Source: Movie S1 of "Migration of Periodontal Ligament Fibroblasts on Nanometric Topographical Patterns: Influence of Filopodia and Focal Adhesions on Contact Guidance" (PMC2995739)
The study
The authors grow fibroblasts taken from the periodontal ligament of healthy extracted human teeth on three kinds of surface: non-patterned, continuous nanogrooves and discontinuous nanogrooves. They compare how the cells attach, spread and migrate on each.

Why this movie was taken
It is the non-patterned control for the migration experiments; other movies show the grooved surfaces. The cells are unmodified and unlabelled, and are filmed by phase contrast with a x10 or x20 objective (which one is not stated for this movie). They were seeded sparsely, at 1,000 cells per square cm, and kept at 37°C and 5% CO2 in a stage incubator. It is a single grey-scale panel with no printed clock or scale bar. The methods give one image every 5 min for periods of up to 24 h; the caption says 1 s of playback is 1 h of real time. The file has 60 frames, but its exact real duration and the time after seeding at which it starts are not stated.

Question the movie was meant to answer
How do these fibroblasts move, and what shapes do they take, on a surface without a pattern?

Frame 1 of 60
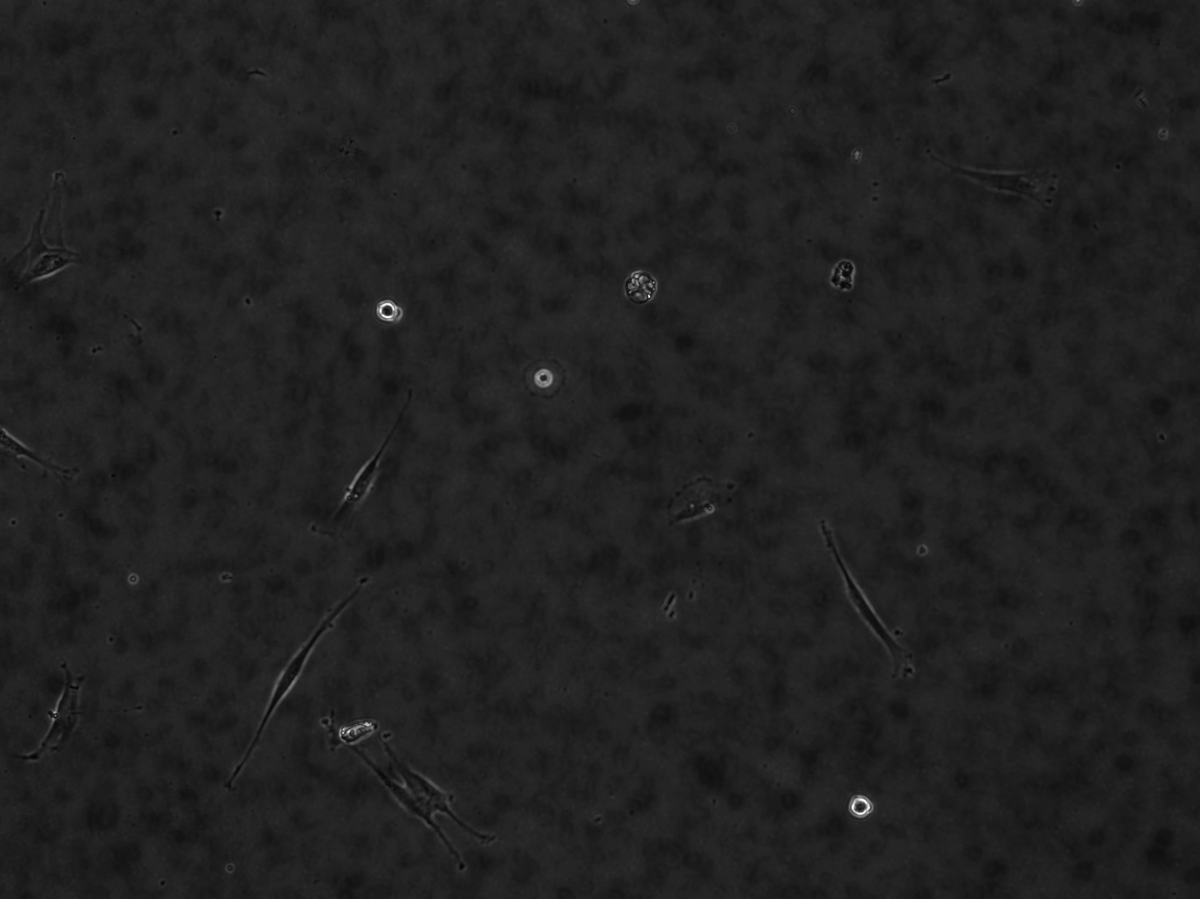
These are human periodontal ligament fibroblasts, the contractile, collagen-remodelling cells of the tissue that anchors tooth to bone, crawling alone on a surface without grooves. Fibroblasts generally move by pushing out a thin actin-driven lamellipodium, gripping the substrate through integrin adhesions, and using actomyosin tension to haul the body forward and peel off the tail. Nanogrooves can bias this cycle by aligning adhesions and actin bundles (contact guidance). Here that cue is absent, so the movie tests what polarity and path the cells generate themselves; sparse seeding limits steering by neighbours.

Several cells are already attached and polarised, so this is not the first moment after seeding. Their long axes point in different directions, as expected without a guiding pattern. Some are slender, bipolar spindles; one near the top tapers to a tail behind a broad, fan-like end, and a half-moon cell near the centre has a wide, thin lamella with its body at the opposite edge, probably its rear. Other cells remain compact and refractile, so weakly spread; one has a faint skirt around it, possibly early spreading. Two granular, vesicle-filled bodies may be dying cells. Direction of travel cannot be read from one frame.

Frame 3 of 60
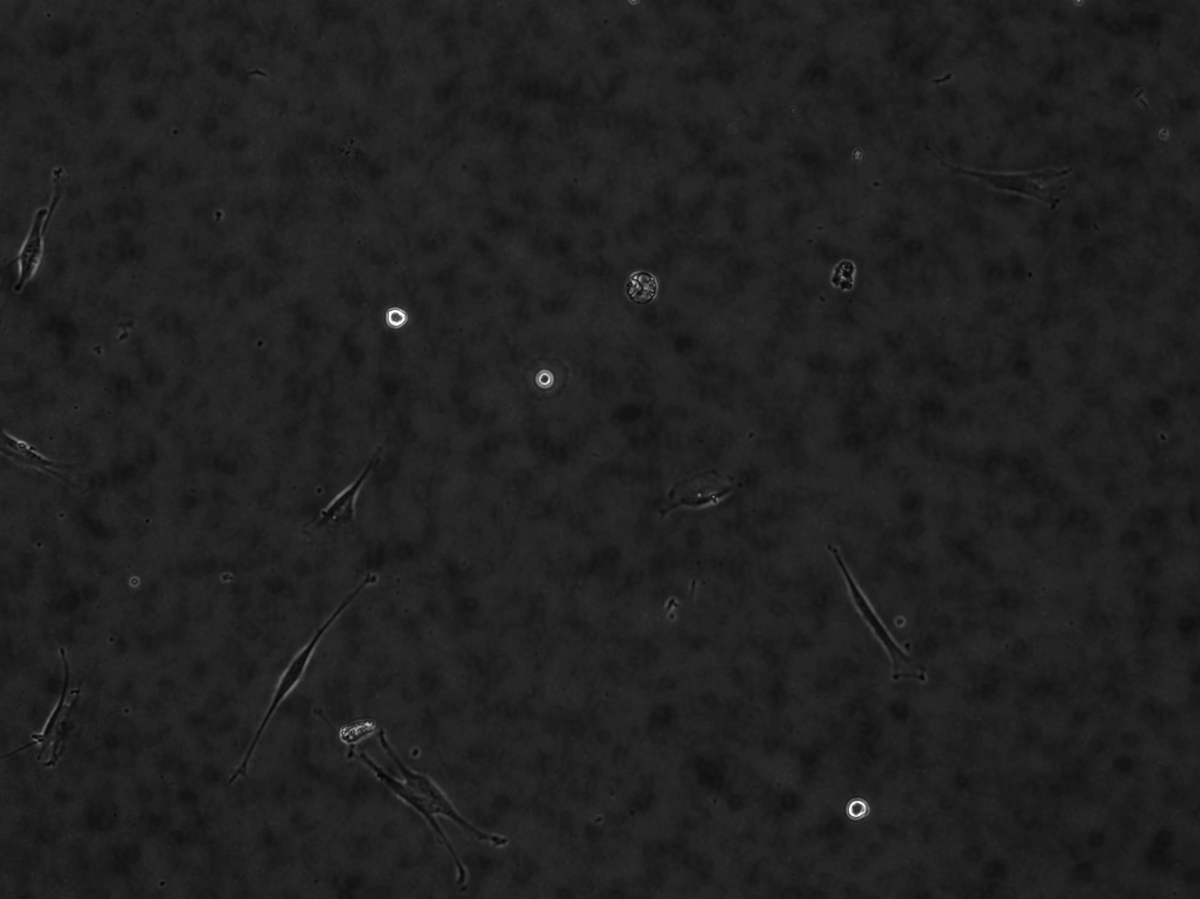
The polarised fibroblasts are now showing which end leads, and each keeps its own heading. The spindle left of centre pulls its long tail in much farther than its front advances, so it shortens while its body moves toward the end that briefly fanned out. This fits rear adhesions giving way and actomyosin tension recoiling the tail. The fan-ended cell near the top moves toward its fan, and the slender cell at right shifts both ends toward its now forked tip, so in these cells the broader end leads.

Other cells change shape more than place. The branched cell at the left edge draws in its side process and becomes a spindle, while the half-moon cell's lamella narrows between two pointed ends, so its polarity looks unsettled. The longest bipolar cell barely moves, probably because its two ends pull against each other. The round cell with the faint skirt has not spread, so early spreading remains unsupported.

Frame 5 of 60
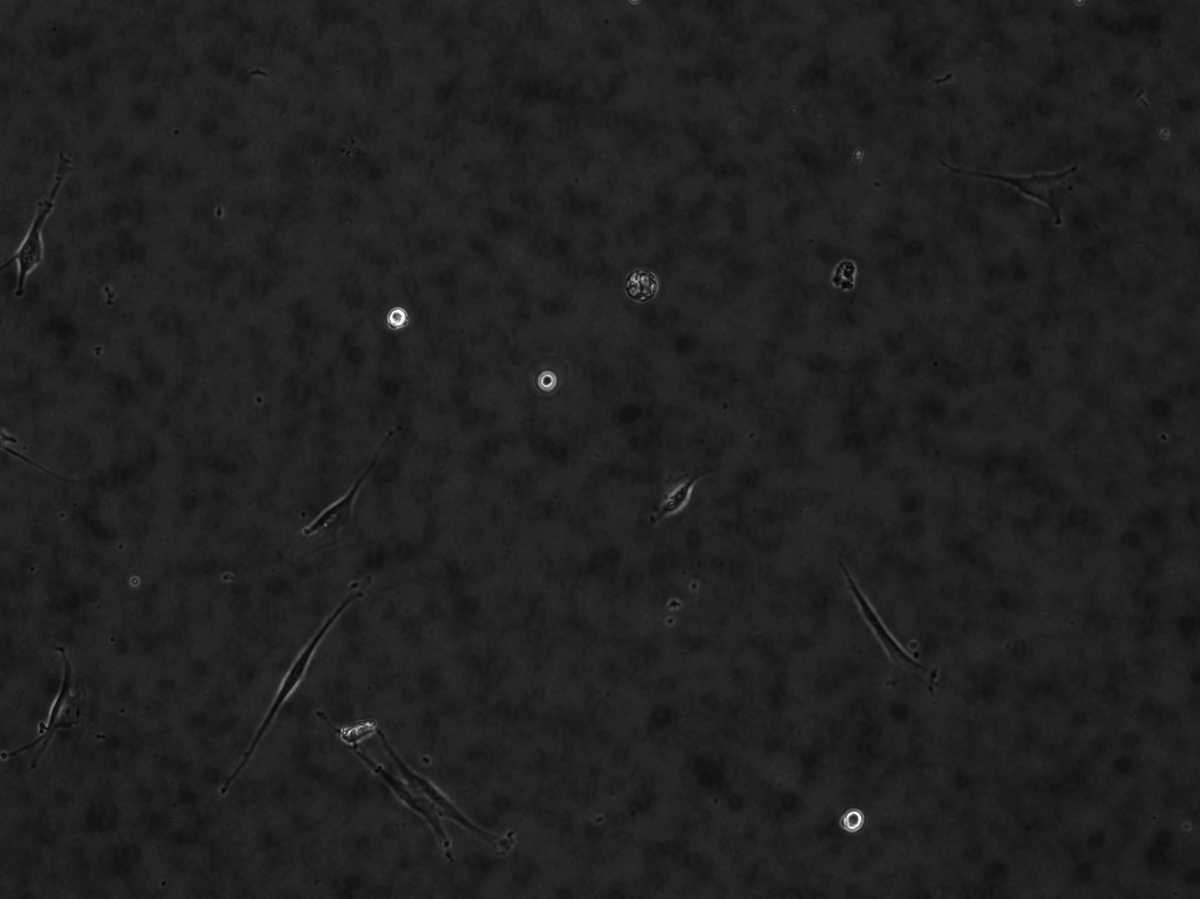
The fibroblasts keep rebuilding their polarity rather than holding one front. The half-moon cell near the centre loses its broad lamella and gathers into a short spindle on a tilted axis, its body moved toward one pointed end and a thin tail left at the other. Its brighter phase halo fits a thicker, contracted body: protrusion probably failed along the wide edge while actomyosin tension pulled in the weakly held margin. The slender cell at right keeps advancing at one arm of its fork while the other arm stays put, so its front is not yet settled. The fan near the top opens into two arms with a concave edge between them, as expected when tension is anchored at two adhesion sites.

The spindle left of centre extends its tail again, so its earlier recoil did not commit it to steady forward travel. The longest bipolar cell now shifts both tips slightly toward its lower end, suggesting its balance is tipping. The compact round cells still have not spread.

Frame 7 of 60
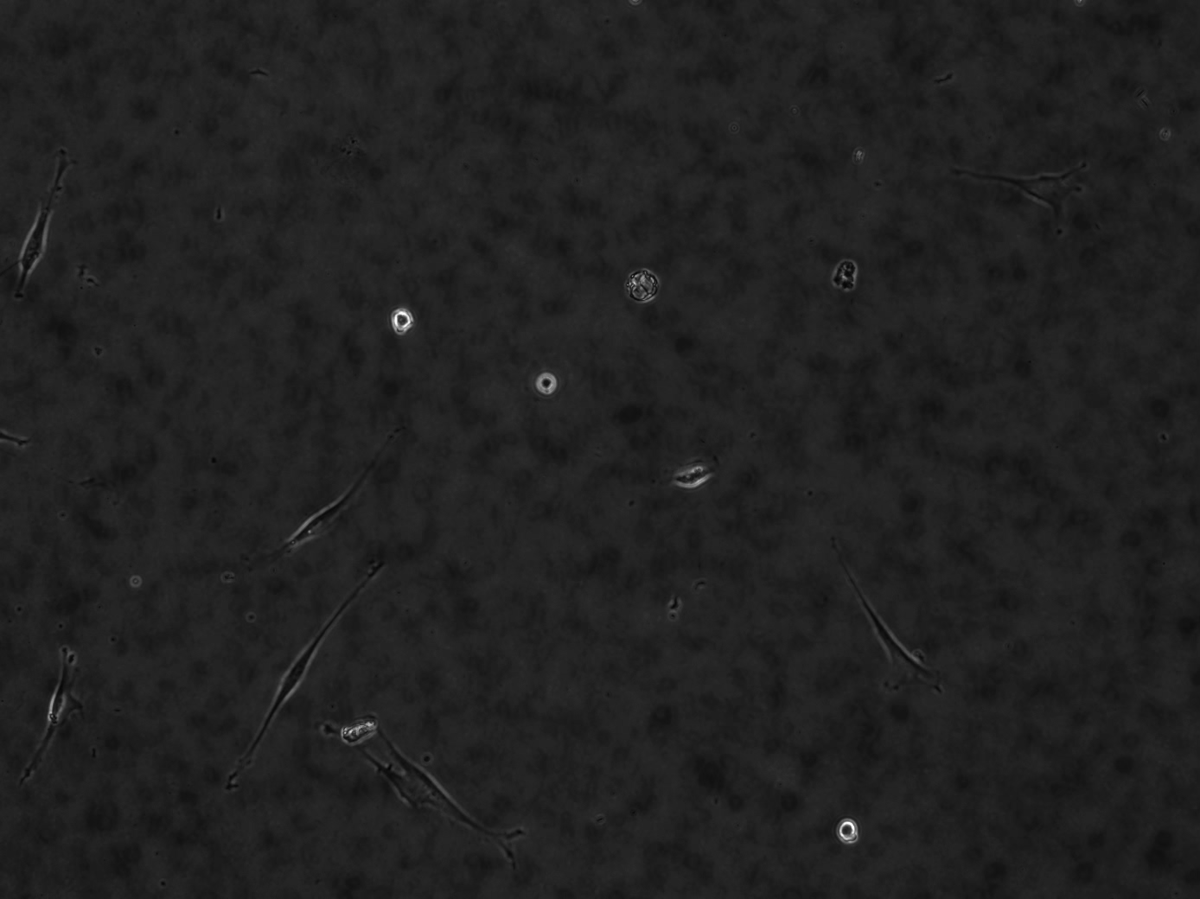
The fibroblasts are switching between stretching and recoil, and their tails set the pace. The cell near the centre first lengthens and opens a small ruffled edge along one flank. It then loses its lower tail and snaps into a short, bright, thick body displaced toward the opposite end, probably because rear adhesions failed under actomyosin tension. The spindle left of centre does the reverse: its tail tip stays put while a thin process reaches well beyond its front, so it stretches more than it travels. At the left edge a long fine process shortens sharply. In the four-armed cell at the bottom, beside a bright granular body, one lower arm pulls in while the other extends and forks, so one cell is swapping protrusions rather than moving on.

The longest bipolar cell now pushes its upper tip out while its lower tip barely moves, so its earlier downward bias has not lasted. The slender cell at right still carries both fork arms while its rear lengthens slightly. The fan-ended cell keeps advancing as its tail shortens. The round cells remain unspread.

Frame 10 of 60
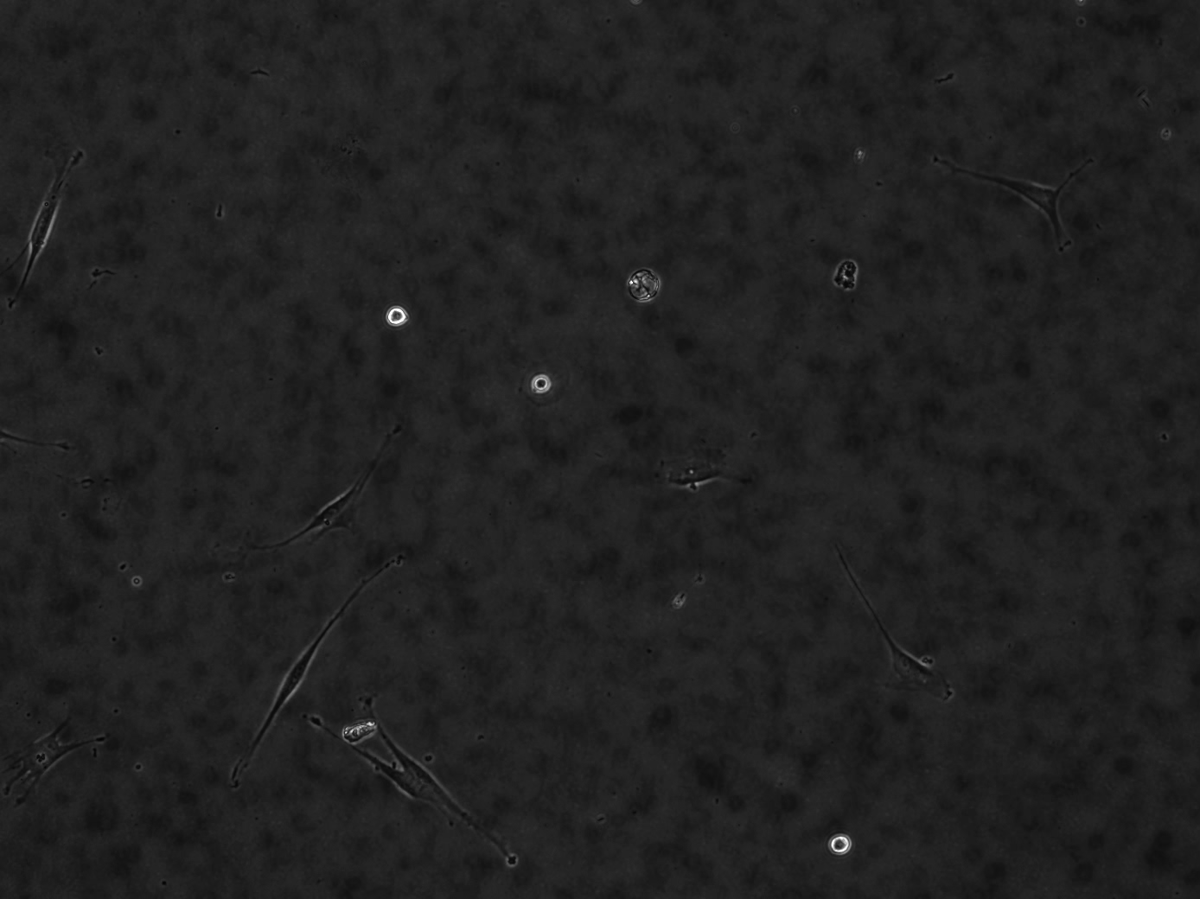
The fibroblasts are showing that contraction can reset polarity: two contract into compact bodies, then spread again in a new shape. The contracted cell near the centre quickly loses its bright halo as it flattens, then rebuilds a thin lamella along its upper side, its body at the opposite edge and a fine process reaching sideways. A smaller spindle near the lower left edge collapses within one frame step into a compact, knobbly body displaced toward its lower end, then sends out several arms and a broad margin on a new axis. Losing old adhesions probably frees actin and membrane to protrude elsewhere, with no groove to restore the former axis.

The slender cell at right fills its fork with one lamella and moves its body into it, while its tail tip stays anchored and the tail thins. The fan-ended cell near the top is no longer simply advancing: its tail tip now extends outward too, leaving it stretched between three arms. The longest bipolar cell lengthens at its upper end only. The compact round cells shift slightly without spreading, so none is firmly attached yet.

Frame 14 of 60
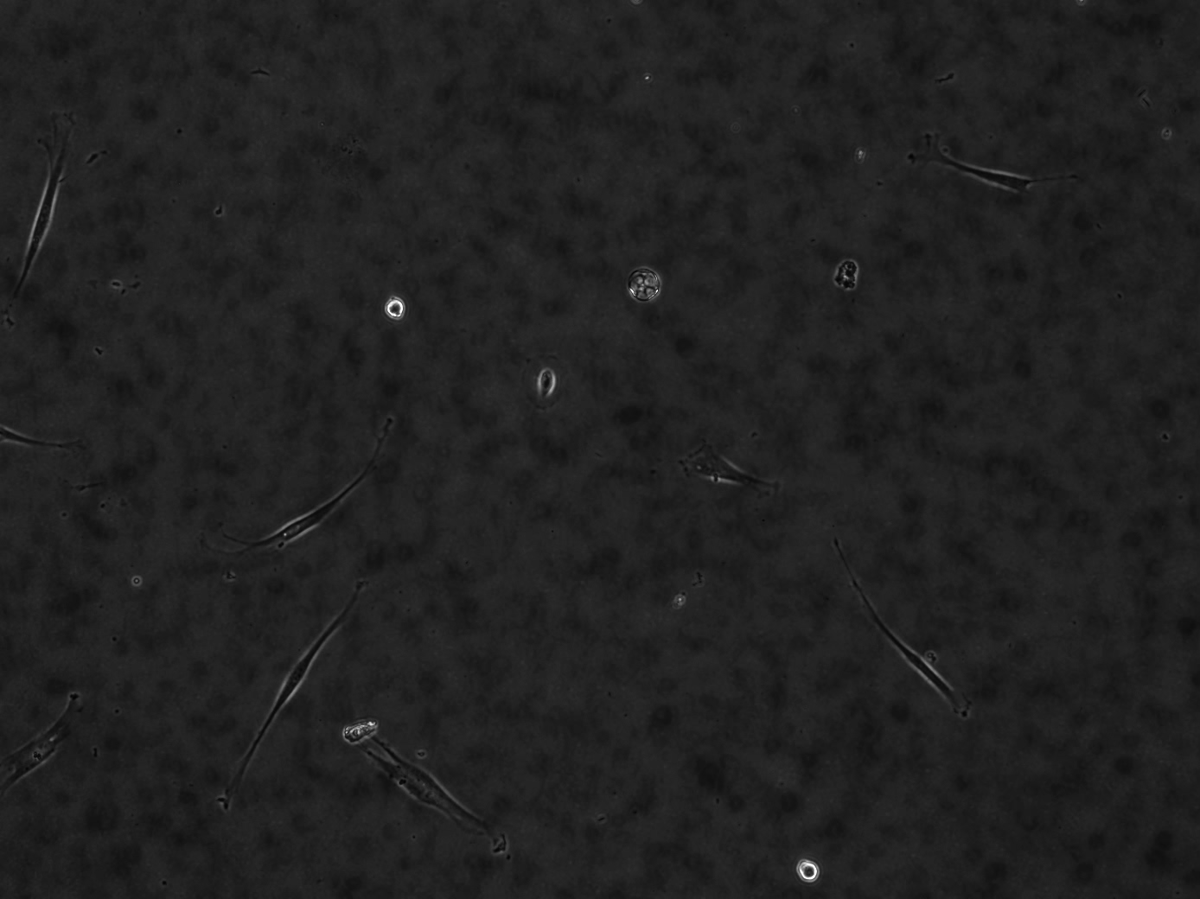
A rounded fibroblast near the centre is now starting to spread: its faint skirt widens into a thin lamella while the bright body flattens and elongates into an oval. Actin protrusion and new adhesions are probably pulling it down, and the lengthening body suggests an axis arising without a groove. This corrects my earlier doubt about its skirt. The round cell at the bottom drifts sideways without flattening, so it is probably barely attached.

Among spread cells, side protrusions are lost and spindles return. The three-armed cell near the top loses its fork quite abruptly, then its former tail tip advances and broadens into a ruffled end, so its polarity appears to be reversing. The slender cell at right keeps its tail tip anchored as its lamella narrows. The longest bipolar cell draws in its upper end and extends the lower slightly, switching bias again. The reset cell near the centre re-contracts onto a tilted axis, then reopens a broad edge, so its new polarity has not lasted.

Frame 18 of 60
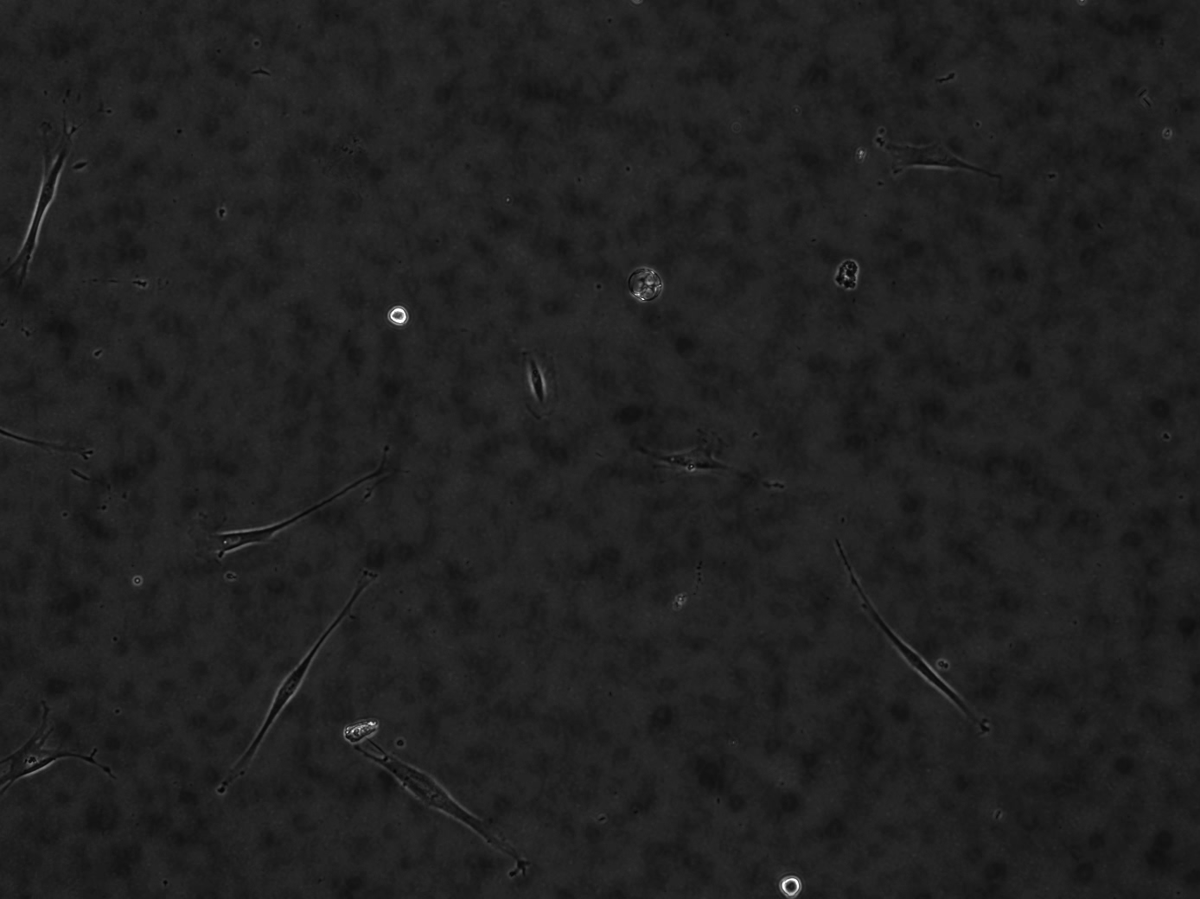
The newly spreading fibroblast near the centre now acquires a polarity axis, and does so abruptly. It first rounds back slightly while its thin skirt persists, then within one frame its body stretches into a flat spindle on a differently tilted axis. So the earlier oval did not fix its direction. Adhesions at the two ends probably now hold actin bundles under tension, an axis set without a groove.

The cell near the top completes its reversal: its trailing process recoils within one frame, then a wide lamella spreads at the newer leading end and the body follows. The spindle left of centre shifts its body toward its lower end, which broadens, while the opposite tip retracts partway and branches.

The reset cell near the centre contracts again but leaves a tip behind, then stretches out with a fine process reaching that site, perhaps along a retained retraction fibre. The longest bipolar cell remains nearly stalled; the compact round cells still do not spread.

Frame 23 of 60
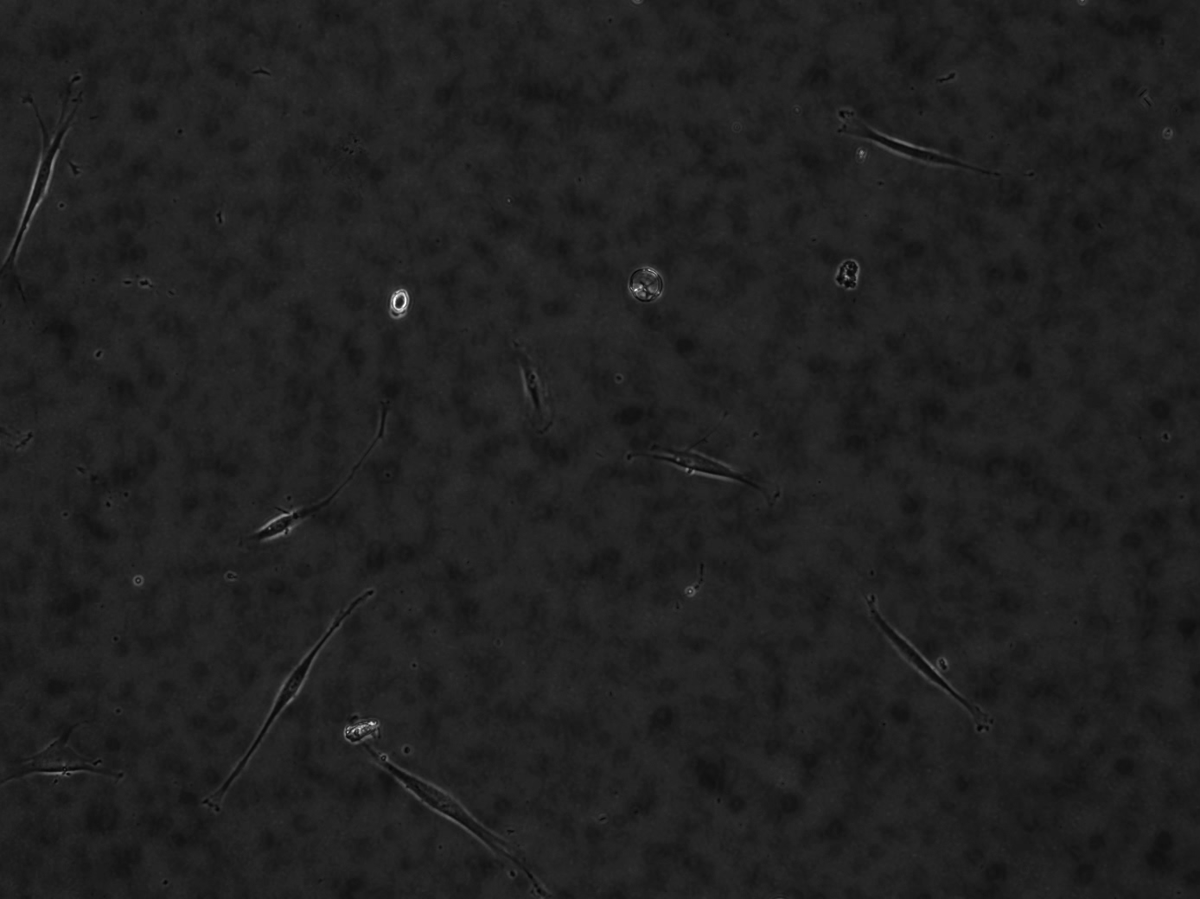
The spindle left of centre is caught in a contest between its two ends, and one end now suddenly lets go. Its long process bends and creeps onward at the tip while the body stays at the forked opposite end. Within the last frame step that fork pulls in and the body recoils along the process, short, thick and bright-haloed. Adhesions at the fork probably gave way under actomyosin tension, so the body's earlier shift toward that end was no commitment; whether the other end will now lead cannot be told yet.

The cell near the top narrows its lamella into a spindle, its front advancing while the tail tip holds. The slender cell at right loses part of its anchored tail abruptly, yet its opposite tip scarcely moves: retraction without net advance. The bottom cell mostly stretches: its far tip advances several times farther than its nucleus, while its other end draws down from two arms to one thin strand that still reaches the granular body. The reset cell draws in its side margin, leaving a fine fibre, and becomes bipolar; the newly spread cell lengthens further. One round cell drifts out of view, supporting weak attachment.

